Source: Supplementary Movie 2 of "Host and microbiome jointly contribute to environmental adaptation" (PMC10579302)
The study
The authors keep a genetically diverse C. elegans population, started with a 43-strain bacterial community (CeMbio43), in non-sterile boxes of compost soil and decomposing chopped fruits and vegetables. After 100 days they harvest worms and microbes and test them in different host-microbiome combinations, on fresh compost or agar plates.

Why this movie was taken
It documents the sampling step of the mesocosm method. A compost sample is covered with M9 buffer, a clear liquid, and filmed. No stain or fluorescent marker is described, so colours are not a readout. Single view, no panels; the view differs between the first and last frames. The box, sampling day, magnification, frame interval and scale are not given. The file has 1361 frames. Supplementary Movie 3 has an almost identical description; this file was assigned by its caption and file order.

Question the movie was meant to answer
What can be seen in and around a mesocosm compost sample after buffer is added, and are there worms that could be collected from it?

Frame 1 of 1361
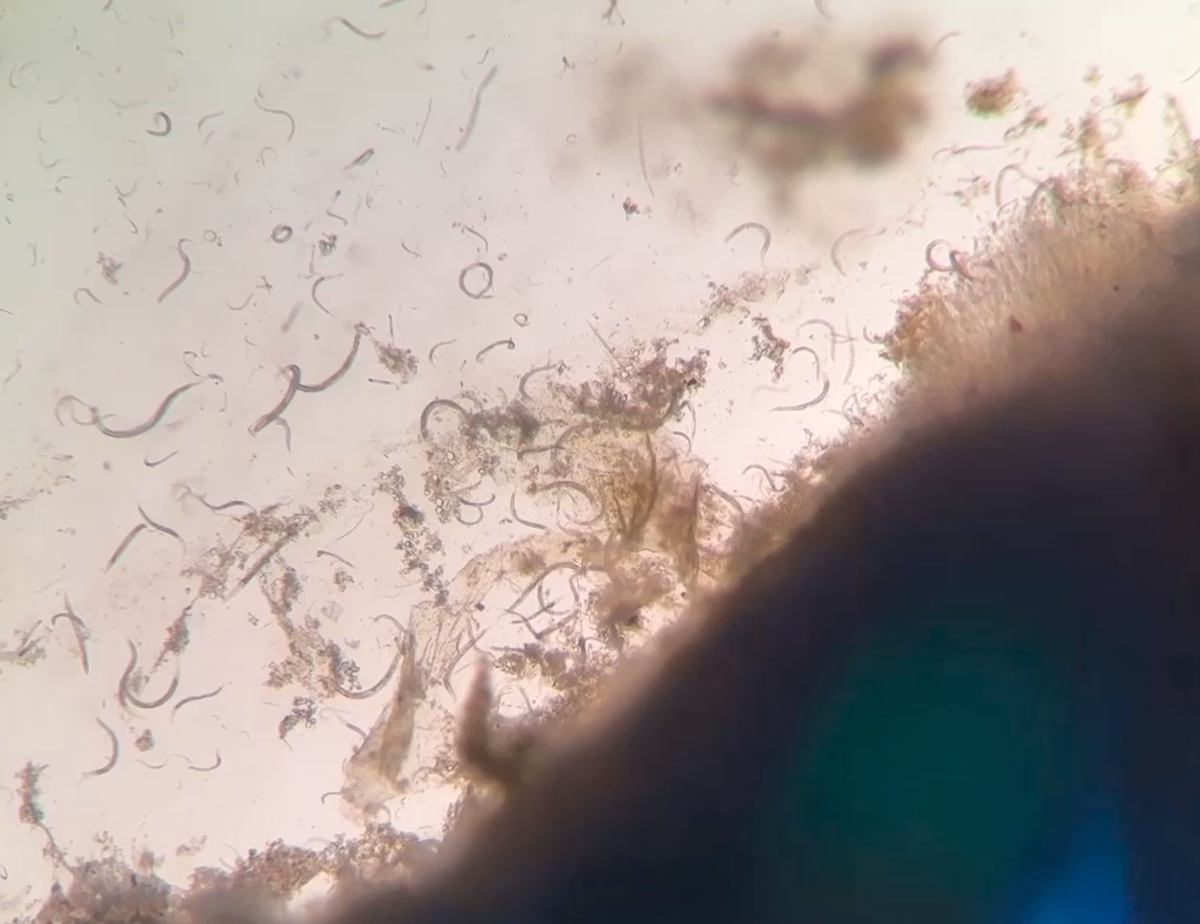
The system is a small piece of a compost ecosystem: rotting plant matter feeds bacteria, and *C. elegans* grazes on those bacteria, drawing them in with its pharynx and crushing them in the grinder. Some microbes survive this and colonise the gut, so the worms both eat and house their microbiome. In other work, well-fed worms go from egg to egg-laying adult in about three days at 20 °C, while crowding and hunger favour the resistant dauer larva. The study asks how worms and microbes change together over 100 days; this movie tests a simpler point, whether worms can be floated out of the compost for collection.

The sample already holds a dense nematode population. Dozens of slender worms lie free in the buffer, and more are tangled in debris along the edge of an opaque lump, whose interior could hide others. They range from tiny threads to much longer, thicker bodies, which suggests mixed larval stages and adults, and so probably reproduction in the compost. Many are bent into arcs or rings, as expected of swimming worms, but a still frame cannot prove they are alive. Species cannot be confirmed at this magnification, and the granular clumps probably combine plant fragments and microbes, with individual bacteria unresolved.

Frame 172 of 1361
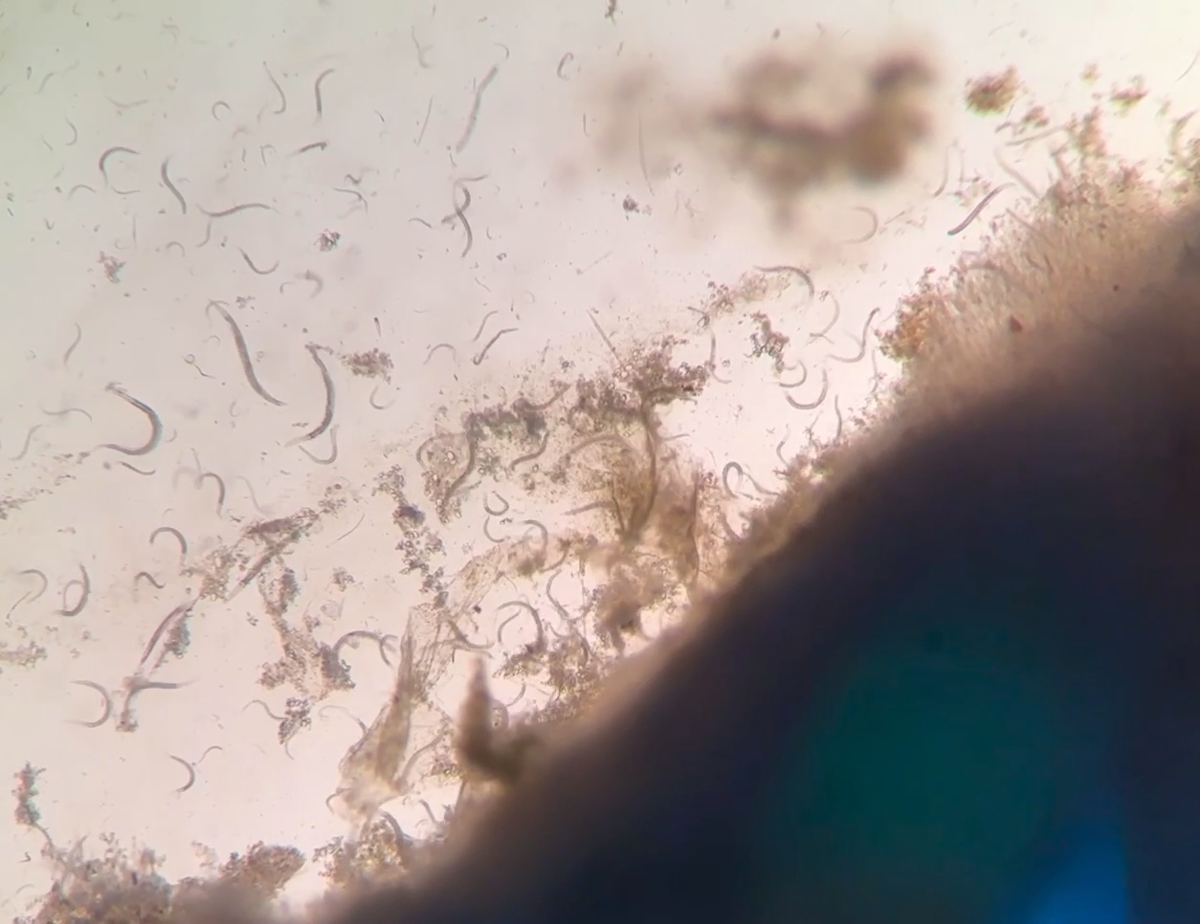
Many of the worms are alive and swimming. The debris clumps and plant strips stay in place while worms among them change bend and position, so their own muscles, not flow, must be moving them. In *C. elegans*, motor neurons excite body-wall muscle on one side while inhibiting the other, and stretch feedback helps pass each bend along the body. In liquid, this gives C-shaped thrashing, consistent with the many arcs here. A full cycle takes roughly 25 to 40 frames, though this cannot become a rate without a frame interval.

One thick worm is tethered: one end stays at a small particle clump throughout while the rest of its body sweeps to and fro. Those sweeps carry it repeatedly across a second thick worm, and the two part only near the end, so tethering, not attraction, may explain the contact. Whether the held end is head or tail is unresolved, so grazing, snagging and adhesion all remain possible. Worms at the plant strips and clumps also keep bending. A few straight, pale threads in open buffer never move: dead or quiescent worms, shed cuticles or fibres. I see no clear outflow from the lump, but active worms are already free for collection.

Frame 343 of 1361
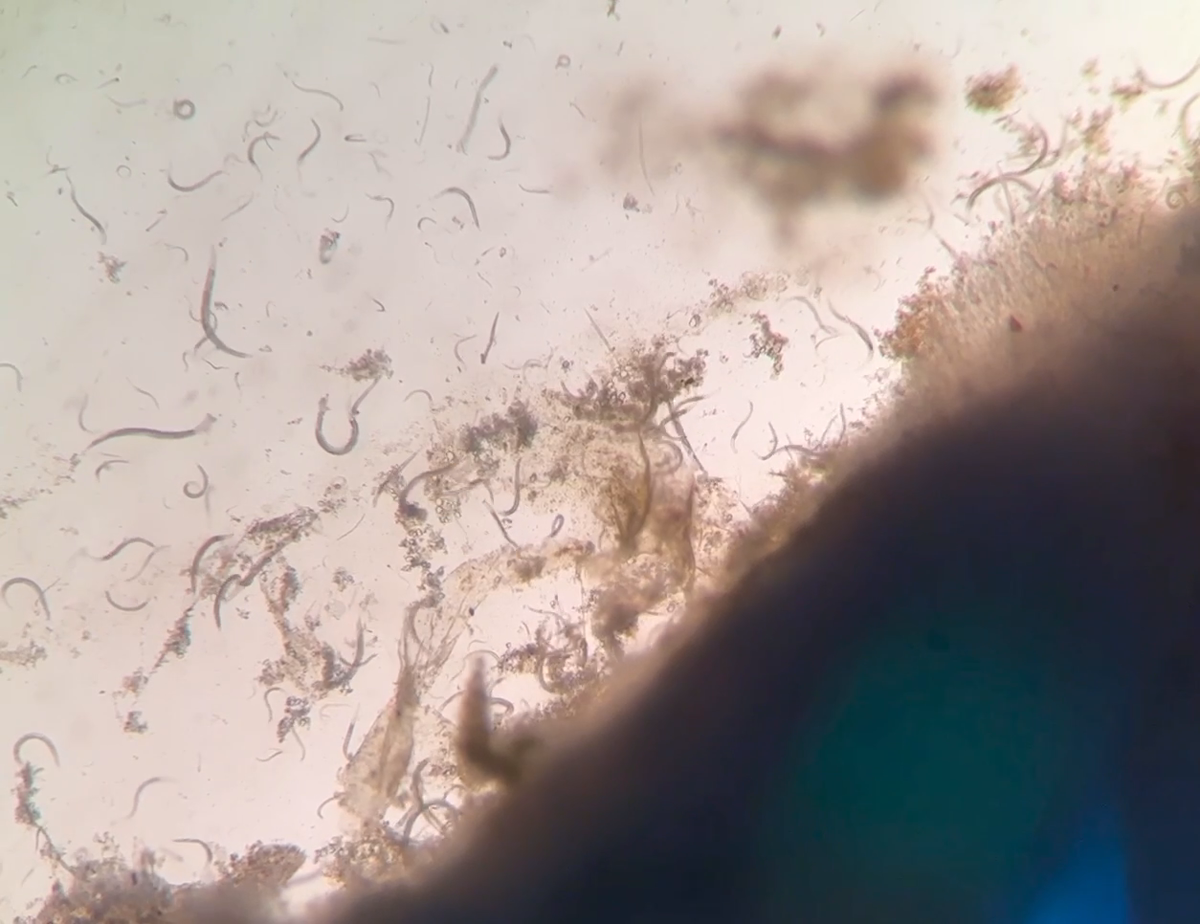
The worms keep swimming, and several now make much deeper bends than an ordinary thrash. A thick worm in the open buffer curls from a C into a tight ring, stays coiled for about 40 frames, roughly a full cycle of ordinary bending, then opens into a long, shallow curve; another coils beside a debris clump and also uncurls. Coiling requires muscle on one side to stay shortened along most of the body. In *C. elegans*, deep omega-like turns reorient the animal, so these may be turns, though brief curling in liquid is also possible.

The tethered thick worm swings off its clump midway through the interval, yet particles remain stuck to the freed end, which favours adhesion or snagging over grazing alone. It still stays close by, so vigorous bending gives it little net travel. Its former thick neighbour beats alongside without touching it again. A slim worm instead crosses its free half through many successive bends; mating, sticking and chance are all possible, since sexes are unresolved.

Within the debris, one worm keeps an end against a dark clump while its body flexes. It may be feeding or caught; pharyngeal pumping is not resolved. The straight, pale bodies remain motionless, so a few are probably carcasses or empty cuticles. I see no net exodus from the lump.

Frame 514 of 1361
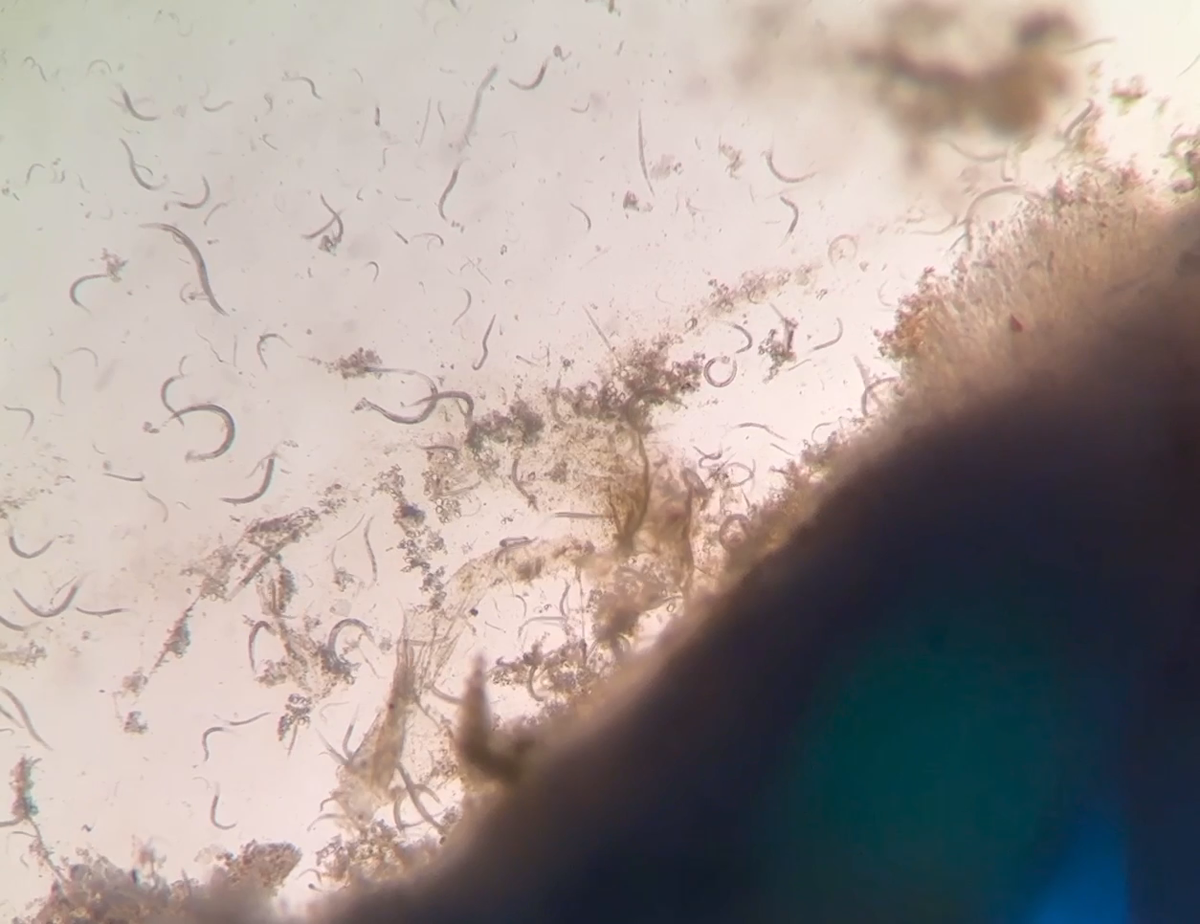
Worms move through the gap between the debris band and the lump, but without a net spread into it. Several first project from a dark clump like a fan, then two cross in clear liquid, and by now others arc and coil there. The gap already held swimming worms at the start, however, and its occupancy has stayed about the same, so arrivals and departures roughly balance. Above the debris band, two large worms appear where the buffer had recently been nearly empty; others swam there at the beginning and then left, which again suggests two-way traffic.

Changing bends point to swimming, probably with freer motion once particles stop holding the body. Some worms may simply have risen into focus. A blurred clump drifts by about the length of a large worm while most in-focus clumps stay put, so flow at other depths may carry some worms. Nothing here separates searching for food from undirected swimming.

The thick worm with particles on one end still flexes near its old clump and now overlaps a worm at the debris edge. Touching worms could be chance contacts or mating attempts, since sexes are not resolved. Emergence from the lump's interior remains unproven.

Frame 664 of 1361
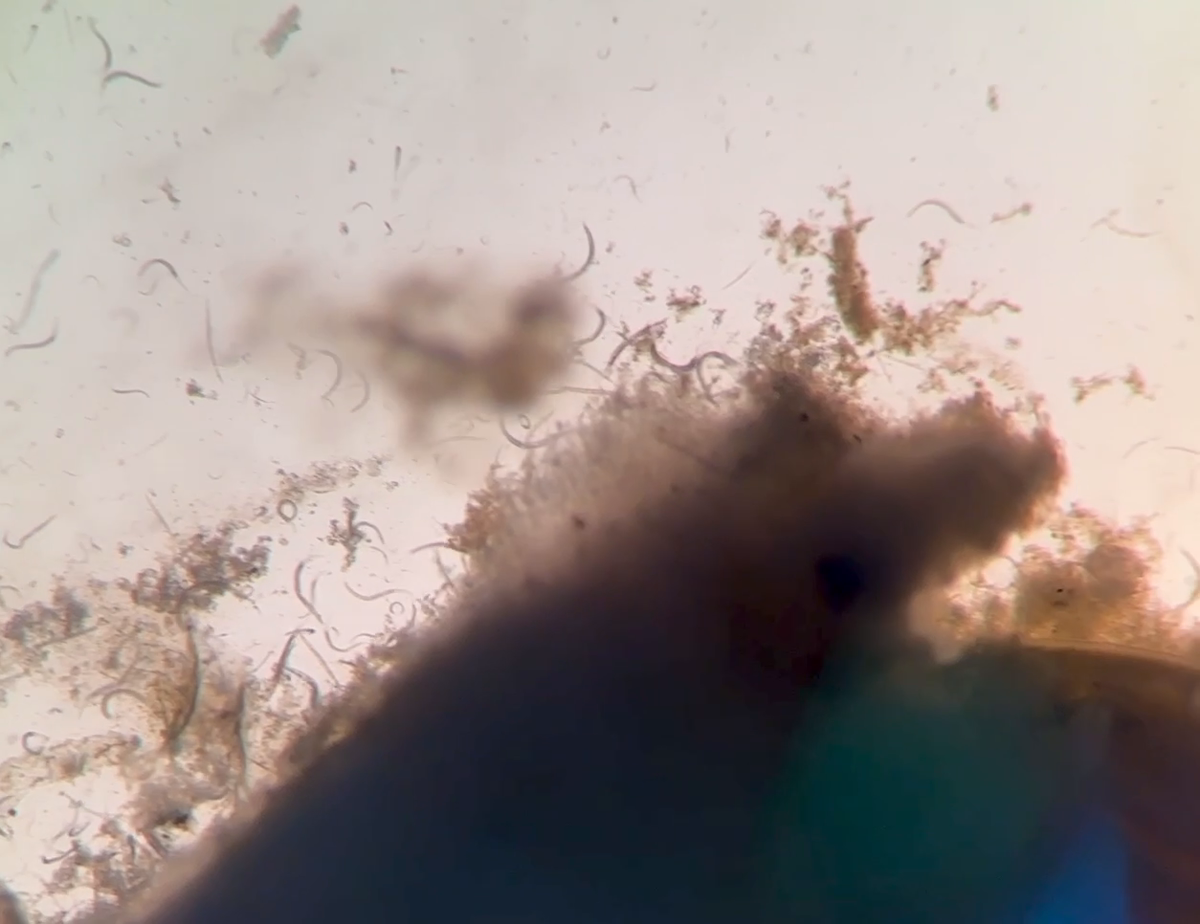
The worms keep swimming, and their distribution now looks patchy: dense around the debris and the lump's edge, sparser in the buffer beyond. The whole sample shifts through the view, bringing in more of the lump, so most of this contrast is newly seen habitat rather than migration. Patchiness could arise because rotting tissue and microbial clumps offer food and cover, but worms washed from the lump might simply not have dispersed far yet.

Before leaving view, the thick worms in the open buffer change from arcs to long curves and back, and two near the debris band cross into an X, so active bending persists. Larger worms also arc along the lump's furry edge, whose fine parallel filaments may be plant hairs or fungal hyphae.

The pale, straight threads keep their shape and spacing relative to the lump, strengthening the view that they are inert. The blurred clump shifts slightly against them, perhaps drifting or merely lying at another depth. I still see no definite exit from the lump's interior.

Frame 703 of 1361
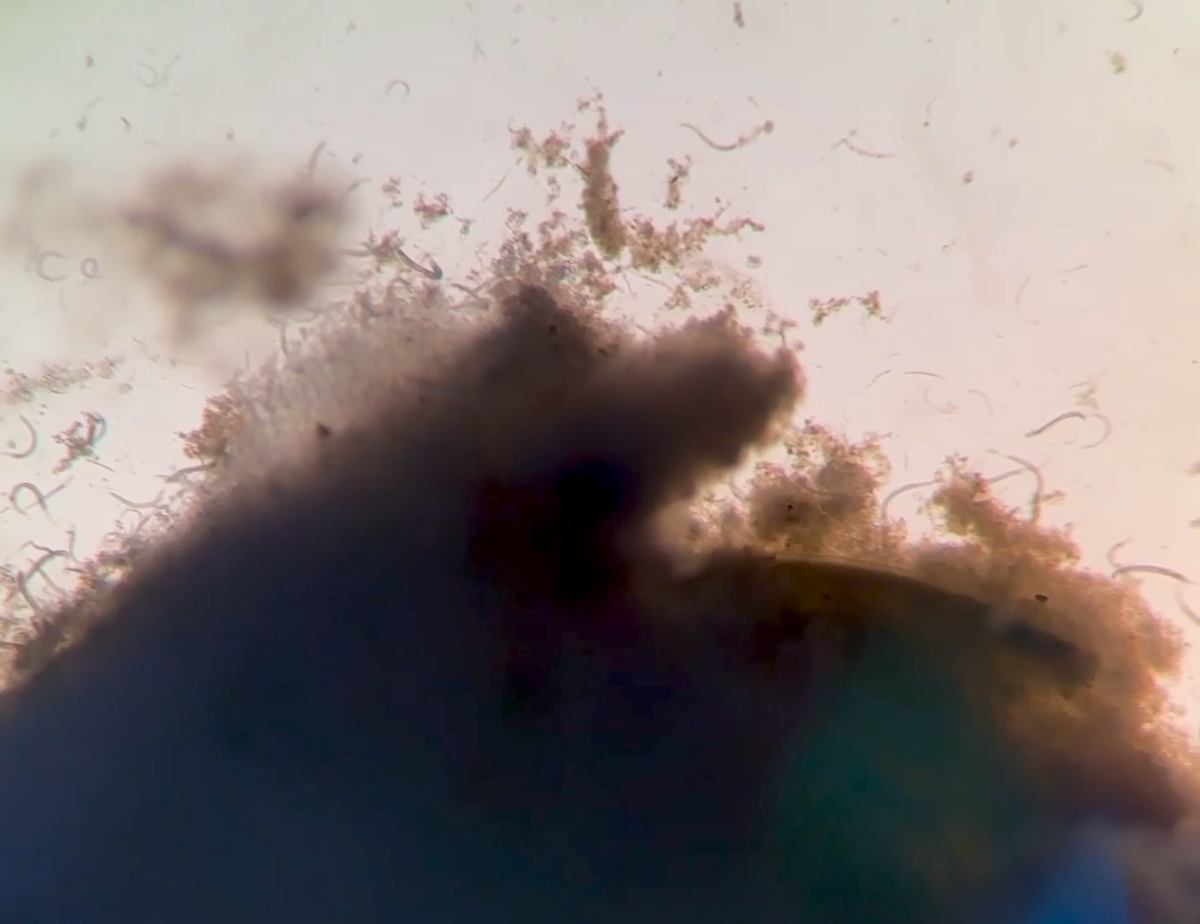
Worms surround the lump on its far side too, so the dense population is not confined to the debris band. As the view moves along, long, curved worms appear beside and projecting from granular material on that margin, and two arc together in the buffer just beyond it. This strengthens the link between worms and decaying matter, although washing them off the lump would give the same pattern. The smooth, translucent curved edge beneath the granules is probably fruit or vegetable skin, with softened tissue and microbes on it.

Swimming continues in the gap between the debris and the lump. A ringed worm at the debris band opens into a long curve, another passes from an S-shape into a tight hook, and a touching pair repeatedly changes from loops to crossed bodies. Two slender neighbours near the blurred clump also tighten from open arcs into curls. Such rapid switching of the bent side needs active muscle. Worms at the lump's edge still cannot be traced back to its interior.

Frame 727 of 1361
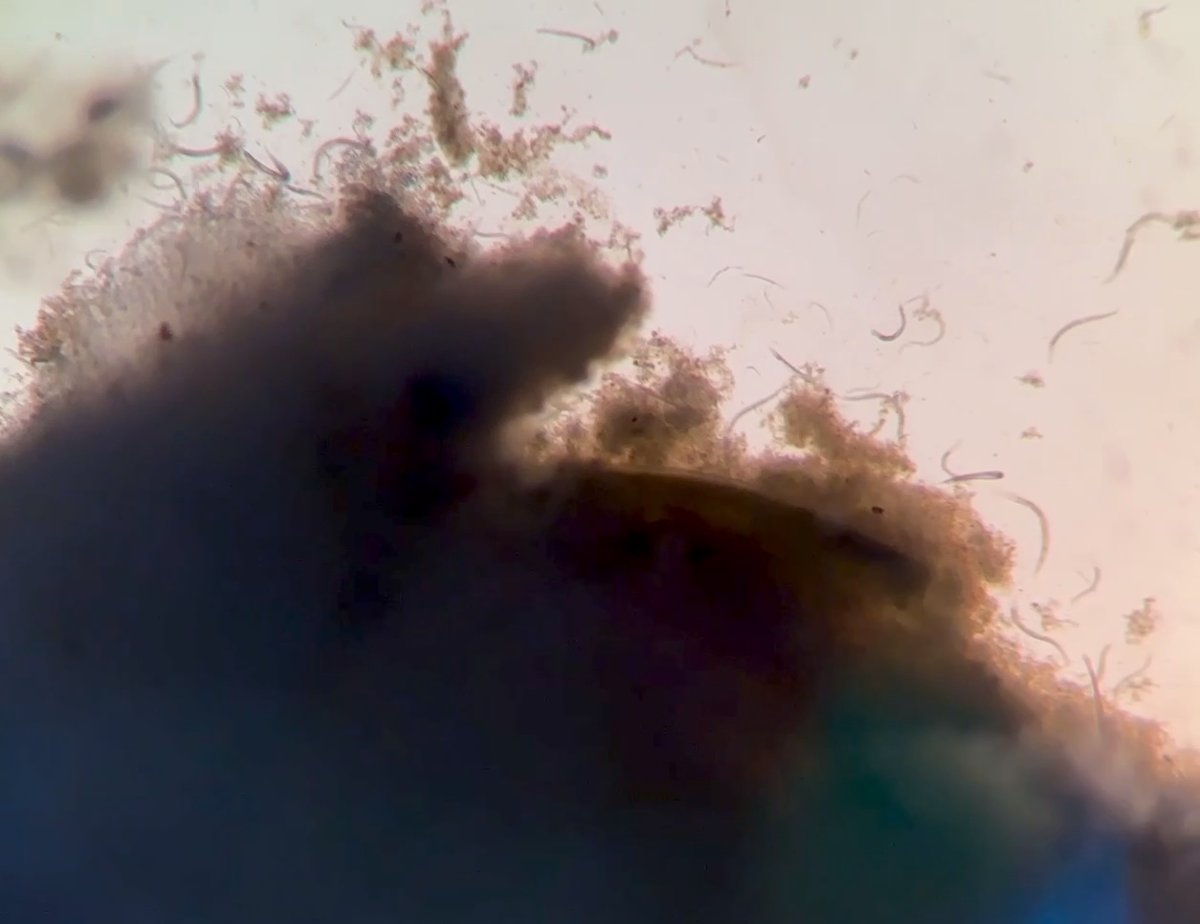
The worms keep flexing strongly even where they touch debris, so attachment or snagging does not stop their muscles from working. One long worm beyond the lump's tip keeps an end at a small particle cluster while its body switches from a shallow curve to an arch bent the other way, then shortens into a gentler bend. It may be grazing on microbes there or may simply be caught. On the skin-covered margin, the two arcing worms separate into distinct curls, while a long worm beside the granules barely changes place.

Further along that margin, more large worms lie in or just off the granular coat, newly in view, extending the association with decaying tissue. Several curved worms also become visible near the lump's tip, some probably uncovered as the blurred clump shifts aside rather than newly arrived. The furry edge's parallel filaments keep their arrangement, so they are probably anchored hairs or hyphae, not worms.

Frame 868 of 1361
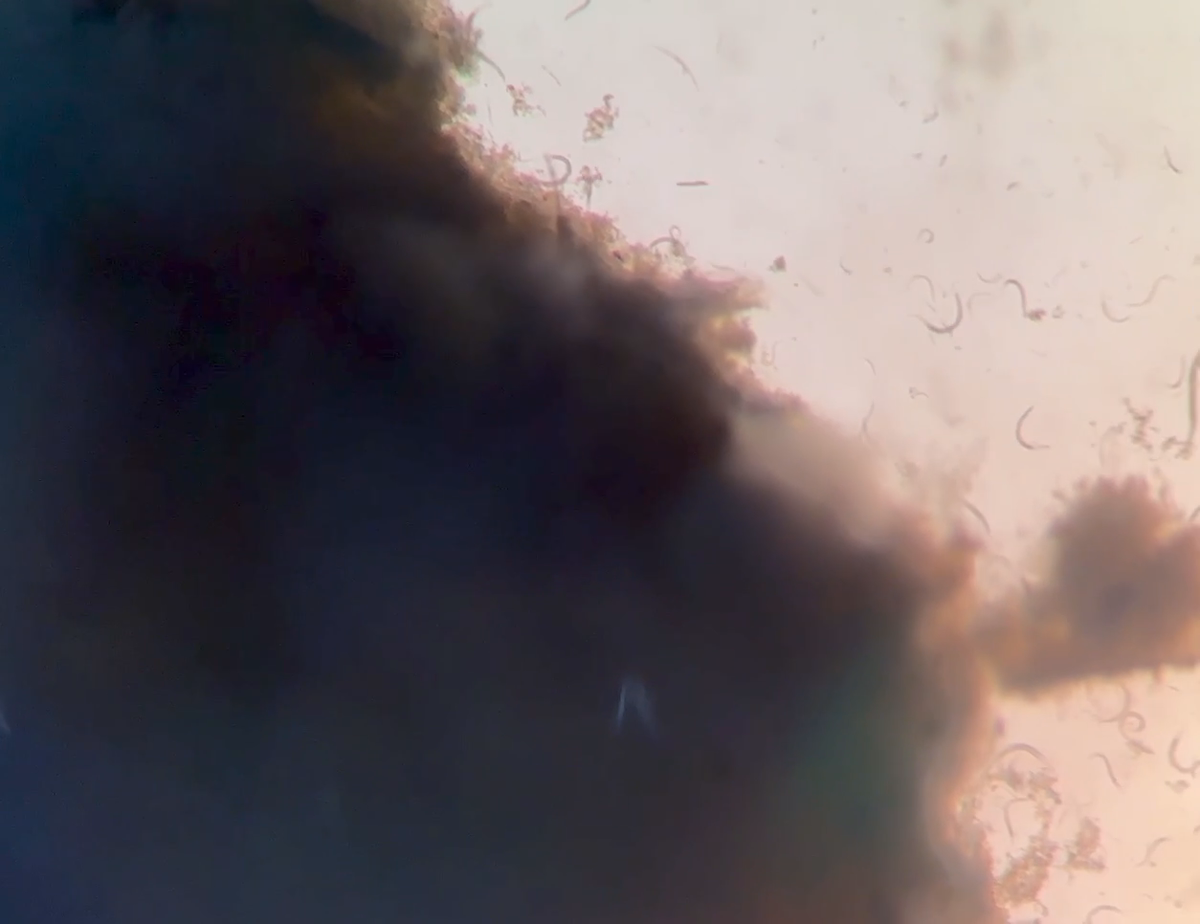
Worms still occupy the surroundings of every stretch of the lump brought in as the view moves along, and here many are also well out in open buffer. This revises my idea of sparse buffer beyond the lump: worms are clustered in places, but not restricted to its edge. Many of the newly visible worms are short and thin, while one much longer, thicker body lies near loose particles. This again suggests mixed stages, with larvae probably supplied by reproduction in the compost, although thin species could also be present.

Beside the skin-covered margin, worms keep switching between loops, hooks and long arcs before that region leaves view, so muscle-driven bending continues. The newly seen worms were followed too briefly to judge each one alive.

A granular mass projects from the lump, with curled worms and loose debris in the buffer beside it, another possible feeding site. Two pale threads over the dark lump move only with it, so they are probably attached fibres. The opaque interior still hides any worms inside.

